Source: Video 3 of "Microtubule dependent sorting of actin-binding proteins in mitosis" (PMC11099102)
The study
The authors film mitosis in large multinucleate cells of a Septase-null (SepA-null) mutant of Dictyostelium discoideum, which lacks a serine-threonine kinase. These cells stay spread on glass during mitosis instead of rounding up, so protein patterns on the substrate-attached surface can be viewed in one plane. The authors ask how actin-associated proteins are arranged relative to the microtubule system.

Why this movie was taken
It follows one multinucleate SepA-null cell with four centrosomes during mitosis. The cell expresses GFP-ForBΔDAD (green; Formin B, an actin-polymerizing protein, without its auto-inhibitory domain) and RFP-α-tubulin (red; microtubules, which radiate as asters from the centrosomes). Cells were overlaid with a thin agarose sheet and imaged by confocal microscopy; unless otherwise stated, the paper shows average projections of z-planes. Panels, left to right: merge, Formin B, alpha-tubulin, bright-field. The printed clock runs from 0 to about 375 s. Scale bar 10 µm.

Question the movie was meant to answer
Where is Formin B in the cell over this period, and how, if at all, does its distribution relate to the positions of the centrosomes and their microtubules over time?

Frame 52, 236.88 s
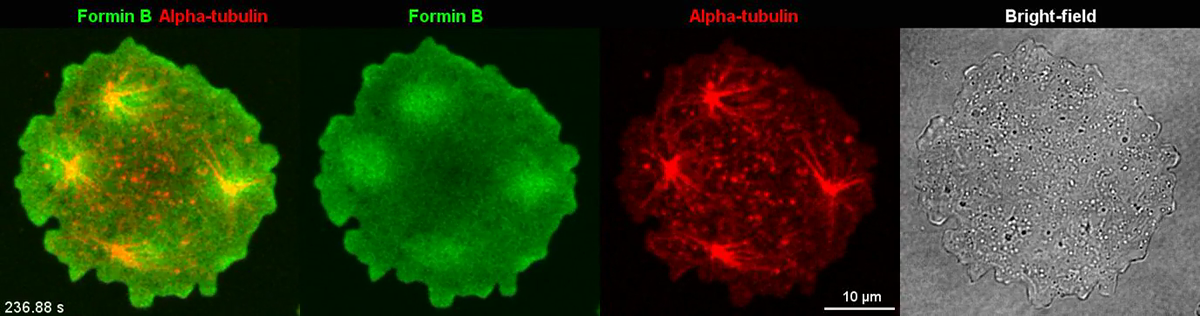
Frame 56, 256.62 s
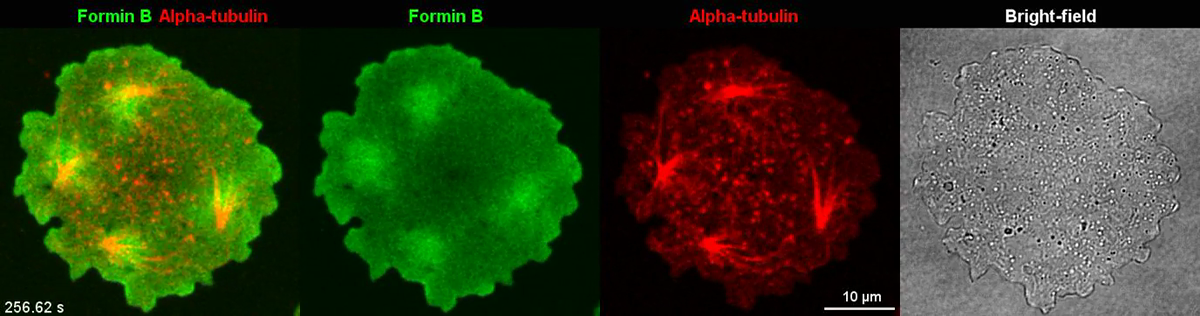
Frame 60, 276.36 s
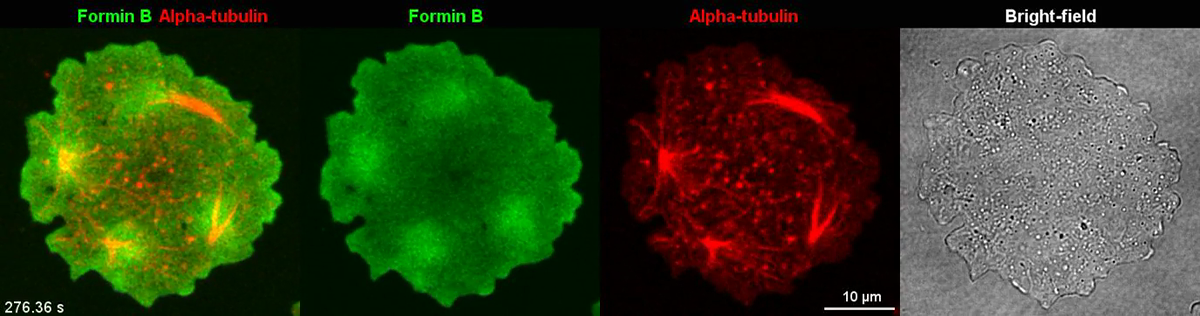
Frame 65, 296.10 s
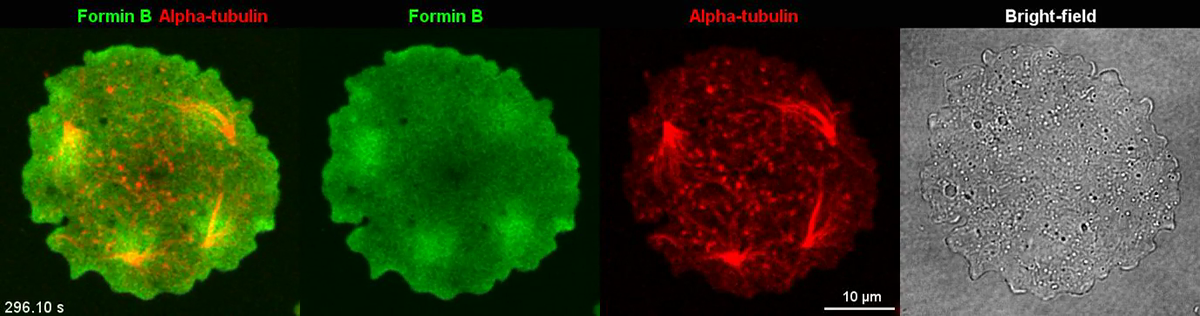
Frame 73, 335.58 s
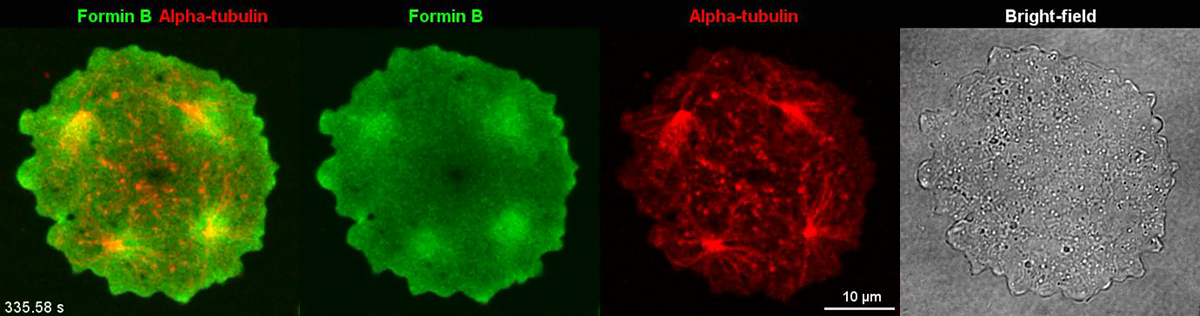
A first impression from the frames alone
Fixed central spot loses Formin B and tubulin together, perhaps the start of a central ring furrow. Seen: from about 237 s one spot inside the already Formin B-poor interior darkens. By 375 s it is a lens of roughly 4 by 2.5 µm with about a quarter of the surrounding Formin B and similarly low tubulin. Formin B seems to fall first, and tubulin loss is clear by about 296 s. The spot hardly moves while all four asters do. It appears 40-60 s after the asters reach a roughly cross-like arrangement around the centre (178-197 s). Known: in SepA-null cells with four peripheral mitotic complexes, a furrow can begin at the aster-free centre and expand as a ring [PMC9016623]. Inference: loss of two unrelated proteins suggests less cytoplasm in the plane, such as thinning, detachment or early perforation, rather than Formin B release alone. A vacuole is the main alternative, and bright-field shows no clear hole.

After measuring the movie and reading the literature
A dark spot forms mid-cell between four asters
In one flat giant amoeba with four microtubule asters, a fixed spot in the middle slowly loses two different fluorescent proteins together, which may be the cell starting to open from its middle, but the film stops before any opening is seen.

What cannot be tested comes first: the film ends at 375 s, and this cell has no z-section, membrane, myosin II or cortexillin image. Whether the spot becomes a furrow is therefore unknown.

SepA-null Dictyostelium cells stay flat in mitosis and are cut by furrows that run between microtubule asters. The first reader saw a spot in the middle of a four-centrosome cell go dark in both Formin B and tubulin, and proposed the start of a central ring furrow.

The spot is real, in one cell. Relative to its surroundings Formin B stays at 0.96 until 138 s, then falls to 0.35 at 375 s; tubulin goes from 0.83 to 0.15. At 19 of 20 time points no other sampled deep-interior site had both proteins below 0.6; at 375 s one of 595 did. Cell-wide intensity is flat. The spot stays put while the asters move, about 11-13 µm from each from 217 s. Formin B does not lead; tubulin falls at least as early, which excludes Formin B release alone.

Video S2 gives a partial control. Three interior spots lost both proteins; two then became clear bright-field holes, with outlines about one time point (34 s) after the loss, and the third refilled. I chose these by eye, knowing the outcome. So a two-colour void can precede an opening, but does not guarantee one. In Video S3 bright-field still shows granules and no edge at 375 s, 59 s after Formin B reached half. Most vacuole-like dots in the same cell are small and sharp, the larger with a bright-field ring, unlike this graded lens, but one stayed nearly still, so a vacuole is not excluded. Local thinning or lifting that starts an interior furrow remains the best reading, at about 60-65%. Control by the asters is not shown, because the aster-free centre, the cell centroid and the image centre nearly coincide.

The source paper prints the spot in Fig. 3a (336, 375 s) without comment and describes furrows as entering from the border. The same group reported in 2022 a rare central furrow in a cell with four peripheral mitotic complexes, which expanded as a ring (PMC9016623). This is at most an early-stage case of that known event. What I did not find described, in the passages read, is both proteins disappearing before a hole is visible. The authors' original z-stacks of this cell, and any frames after 375 s, could decide: is there a gap next to the glass, and does it expand?

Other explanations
1. Vacuole or other excluded organelle (20%). For: vacuole-like dots also exclude both proteins (0.42-0.45 Formin B, 0.12-0.23 tubulin); one near x50, y160 stayed nearly still at 256-276 s at these levels, so fixity alone does not exclude a vacuole. Against: those dots are small and sharp, with a bright-field ring for the larger ones; this spot is an irregular lens with a graded halo, falls over about 160 s, and has no ring.
2. Shallow detachment or height change that later reverses (15%). For: site C of Video S2 recovered. Not testable in a projection that ends at 375 s.
3. Bleaching or parked beam at the image centre (1-2%). For: 0.8 µm from image centre. Against: mobile protein should refill in seconds (inference); Video S2 spots are off-centre.
4. Formin B release alone (<1%). Against: tubulin falls as early and deeper.
5. Display or focus drift (<1%). Against: flat cell mean and background.

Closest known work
PMC9016623 (opened, passages only; its figures and movies not seen) is nearest: a cell of the same kind of study with four mitotic complexes near the border, a furrow starting in the aster-free centre and expanding as a ring (its Fig. 7: complexes peripheral to 547 s, furrow at 872 s, expansion 975-1471 s), called rare. Same: place, geometry, number of complexes. Differs: tubulin and histone markers with bright-field; the passages read do not describe two-protein loss before a hole. Left as new: at most that early stage. PMC7349700 (opened, passages): furrows between asters in fused cells; no central opening in the passages read. PMC11099102 (source, opened). PMC5735089, PMC9895069 (not opened, abstracts only): adhesion and wounds in Dictyostelium division.

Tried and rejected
Formin B falling before tubulin: rejected. Bleaching, focus or display change of the whole cell: rejected. Chance dark patch: rejected by the grid null, with the one exception at 375 s. Bright-field hole at the spot: looked for and not found; the r 6 px texture measure that falls to 4-5 in Video S2 holes stays at 25.5 here at 375 s. Separating aster-free centre from cell centroid or image centre: not possible. 'The void predicts a hole': narrowed, because site C of Video S2 refilled. 'Vacuoles always move': withdrawn.

